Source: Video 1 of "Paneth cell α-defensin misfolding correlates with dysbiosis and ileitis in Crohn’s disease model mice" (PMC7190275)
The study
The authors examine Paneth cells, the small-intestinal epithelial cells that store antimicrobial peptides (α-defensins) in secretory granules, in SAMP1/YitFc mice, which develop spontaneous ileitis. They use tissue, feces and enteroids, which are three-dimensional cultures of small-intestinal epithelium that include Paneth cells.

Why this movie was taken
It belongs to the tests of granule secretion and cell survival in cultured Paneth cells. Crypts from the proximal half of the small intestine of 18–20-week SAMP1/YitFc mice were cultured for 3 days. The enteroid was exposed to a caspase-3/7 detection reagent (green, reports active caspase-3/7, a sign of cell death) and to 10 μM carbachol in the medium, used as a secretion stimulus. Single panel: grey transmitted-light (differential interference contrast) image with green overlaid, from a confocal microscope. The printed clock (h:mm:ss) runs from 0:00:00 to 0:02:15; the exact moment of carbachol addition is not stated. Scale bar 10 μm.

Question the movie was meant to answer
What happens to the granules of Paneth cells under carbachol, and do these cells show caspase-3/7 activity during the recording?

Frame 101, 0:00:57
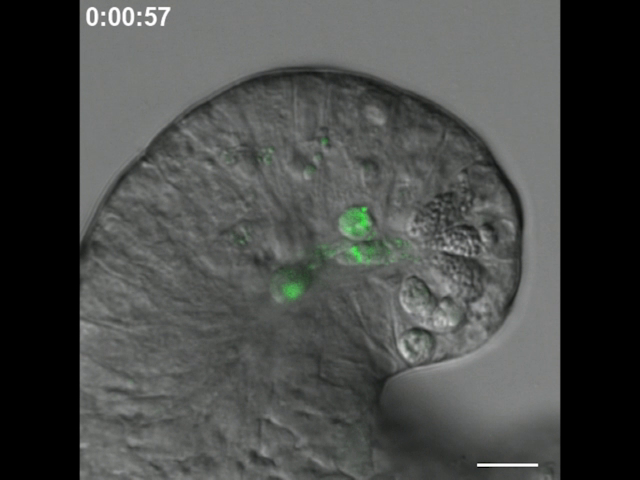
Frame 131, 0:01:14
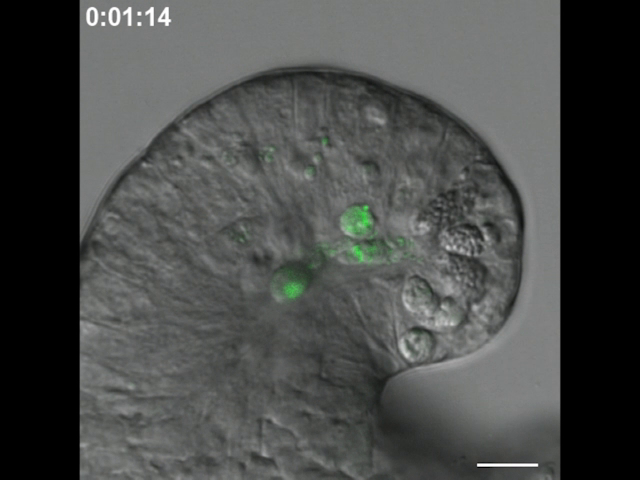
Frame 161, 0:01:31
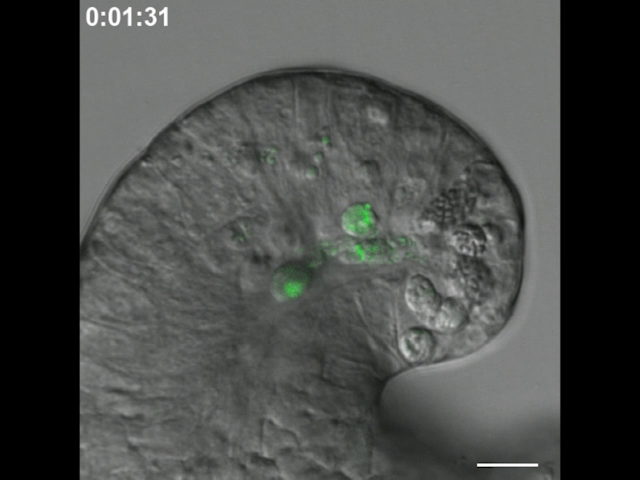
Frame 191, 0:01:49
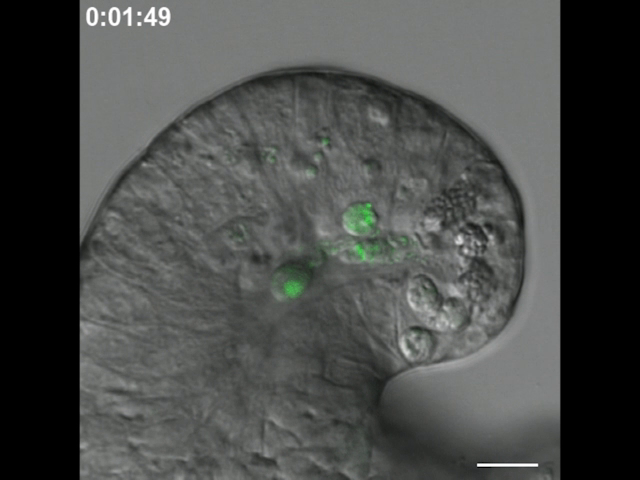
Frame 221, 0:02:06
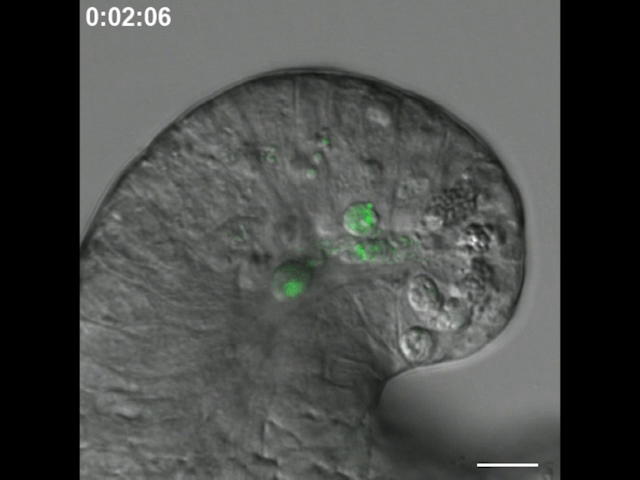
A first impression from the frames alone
A smooth, refractile apical body replaces granules in one step and persists over a minute without clearing. The frames show granules at this tip giving way near 0:00:58 to a smooth, rounded body that is larger than a granule. It stays, widens slowly and only dims near the end, while single-granule losses elsewhere finish in about half a second. Simple full-collapse release should not leave such a body. I infer a compound-fused or swollen compartment whose contents hydrate slowly behind a narrow or closed pore. The alternatives are a vacuole, a large endocytic compartment retrieving membrane, or a neighbouring structure entering focus. If real, Paneth secretion has two modes: fast single-granule loss and slow release from a large compartment.

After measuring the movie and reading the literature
Bright patch grows in jumps as granules vanish
In one stimulated Paneth cell, a bright patch at the edge facing the gut space changed in sudden jumps as neighbouring granules vanished and stayed for over a minute, which could mean granules emptying into one lingering pocket but could also be an optical edge effect.

Paneth cells pack antimicrobial peptides into granules and lose them toward the lumen under carbachol. The first reader saw a smooth bright body replace granules at the lumenal tip of one cell in one step near 0:00:58 and proposed a slow second mode of release.

First, the limits. This is one body, one enteroid and one optical plane, with no unstimulated movie. The decisive tests (lumenal dye, membrane and cargo labels, z-stacks) could not be run. A persistence test did not separate granule-loss sites from random points.

The event itself is real. Between frames 101 and 102 the tip brightens from 110 to 135 and stays up, and local texture falls from SD 16.3 to 9.4. Far tissue never crosses the same threshold.

The description needs correcting. A bright rim lined this edge from frame 1, and by frame 76 it ringed a dark granule-sized centre; step 102 removed that centre. Afterwards the patch changed by further jumps. Of 21 rising steps nearby, 13 adjoined the existing body and 5 clearly became part of it; 8 did not. All 25 nearby steps, rising and falling, were mostly complete in one frame. Width rose from about 1.0 to 2.7 um, yet thresholded area fell from 221 to 134 px, rose to 194 and ended at 160, so growth is not steady. The patch is polygonal and mottled. Bright lumenal-edge patches occur in 3 of 3 visible Paneth cells, in one from the start.

My best reading, at 38%, is sequential compound exocytosis: deeper granules emptying into an already opened apical pocket. Acinar cells do this, shown with fluid-phase dye, and their post-exocytic structures can persist as vacuoles. Here the mechanism is inferred. An optical rival is almost as likely, at 34%: in this image dense bodies are bright on their lower-left side, where the patch sits, so it may be relief at the edge of the granule pile, redrawn at each loss. Residual luminal material or a focus change also remain. A slow second mode is not supported, because changes near the body are as abrupt as elsewhere.

The source paper reports granule area and caspase activity only. Its Fig S7B shows a pale patch at this edge after stimulation, unmarked. The same preparation was filmed before, with apical granules released first. What is left as new is a stepwise, persistent body in one living Paneth cell; older electron-microscopy papers cited in a check could not be read.

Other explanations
(a) DIC edge or relief effect, about 34%: the bright side of the granule pile, redrawn when an edge granule is lost. For: round bodies are bright toward lower-left (dipole -122 to -145 deg), the side where the body lies; the rim pre-exists; bright edges occur in 3 of 3 cells. Against: the later plateau is 14-16 px wide and textured. My DIC integration could not decide.

(b) Spent matrix or luminal material in a recess, about 14%: fits persistence and partial dimming; needs a membrane marker to separate.

(c) Neighbouring structure entering focus, about 8%: no z-stack; abrupt jumps argue against it.

(d) Endocytic vacuole, about 5%: expected to grow smoothly, whereas changes are abrupt.

(e) Compression or splice artefact, about 1%: the frame 102 step is not on a periodic frame-difference peak; one minor nearby step (203) is.

Light damage is a possible modifier, untested: vacuole formation is a listed sign of phototoxicity and high light dose impaired Paneth secretion (PMC11567556); low laser power was used here.

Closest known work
Nearest by preparation: PMC6389922 (opened): time-lapse DIC of enteroid Paneth cells with 10 uM carbachol, apical granules released first. Same cell, stimulus and imaging; the text returned no passage on a persistent body or granule-granule fusion. Its videos were not viewable.

Nearest by mechanism: PMC3355174 (opened): acinar cells, dye-filled omega profiles, up to five adjacent granules fusing in sequence. Proven with dye there; not here.

PMC7469629 (opened): compound exocytosis in acinar cells leaves post-exocytic structures that become vacuoles. Different cell.

PMC3388092 (opened): dye-filled, actin-coated individual fused granules in acinar cells.

PMC12866826 (opened): carbachol-triggered compound exocytosis in colonic goblet cells.

PMC9906427 (opened): Paneth review; the degranulation passages list stimuli, none describes compound fusion.

PMC11996175 (opened): carbachol degranulation in explants; cites Satoh 1989 and 1992, which I could not open and which may already describe such profiles in Paneth cells.

PMC11567556 (opened): phototoxicity in enteroids.

Left as new: only the stepwise, persistent bright body in one living Paneth cell.

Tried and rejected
Single-step formation, smooth round shape, uniqueness to one cell: rejected. A separate slow release mode: unsupported. DIC phase integration: streaky, no conclusion. Persistence compared with elsewhere and with random starts: no difference, so the tracker cannot test special persistence. My first list of growth steps used a one-frame filter and counted steps by distance only; rerun unfiltered with body contact, frame 153 dropped out and frames 130, 177 and 200 joined only weakly. Thresholded area: not monotonic, against steady growth. The 142 steps include dark changes and shifting granules, so they are not a count of exocytoses.

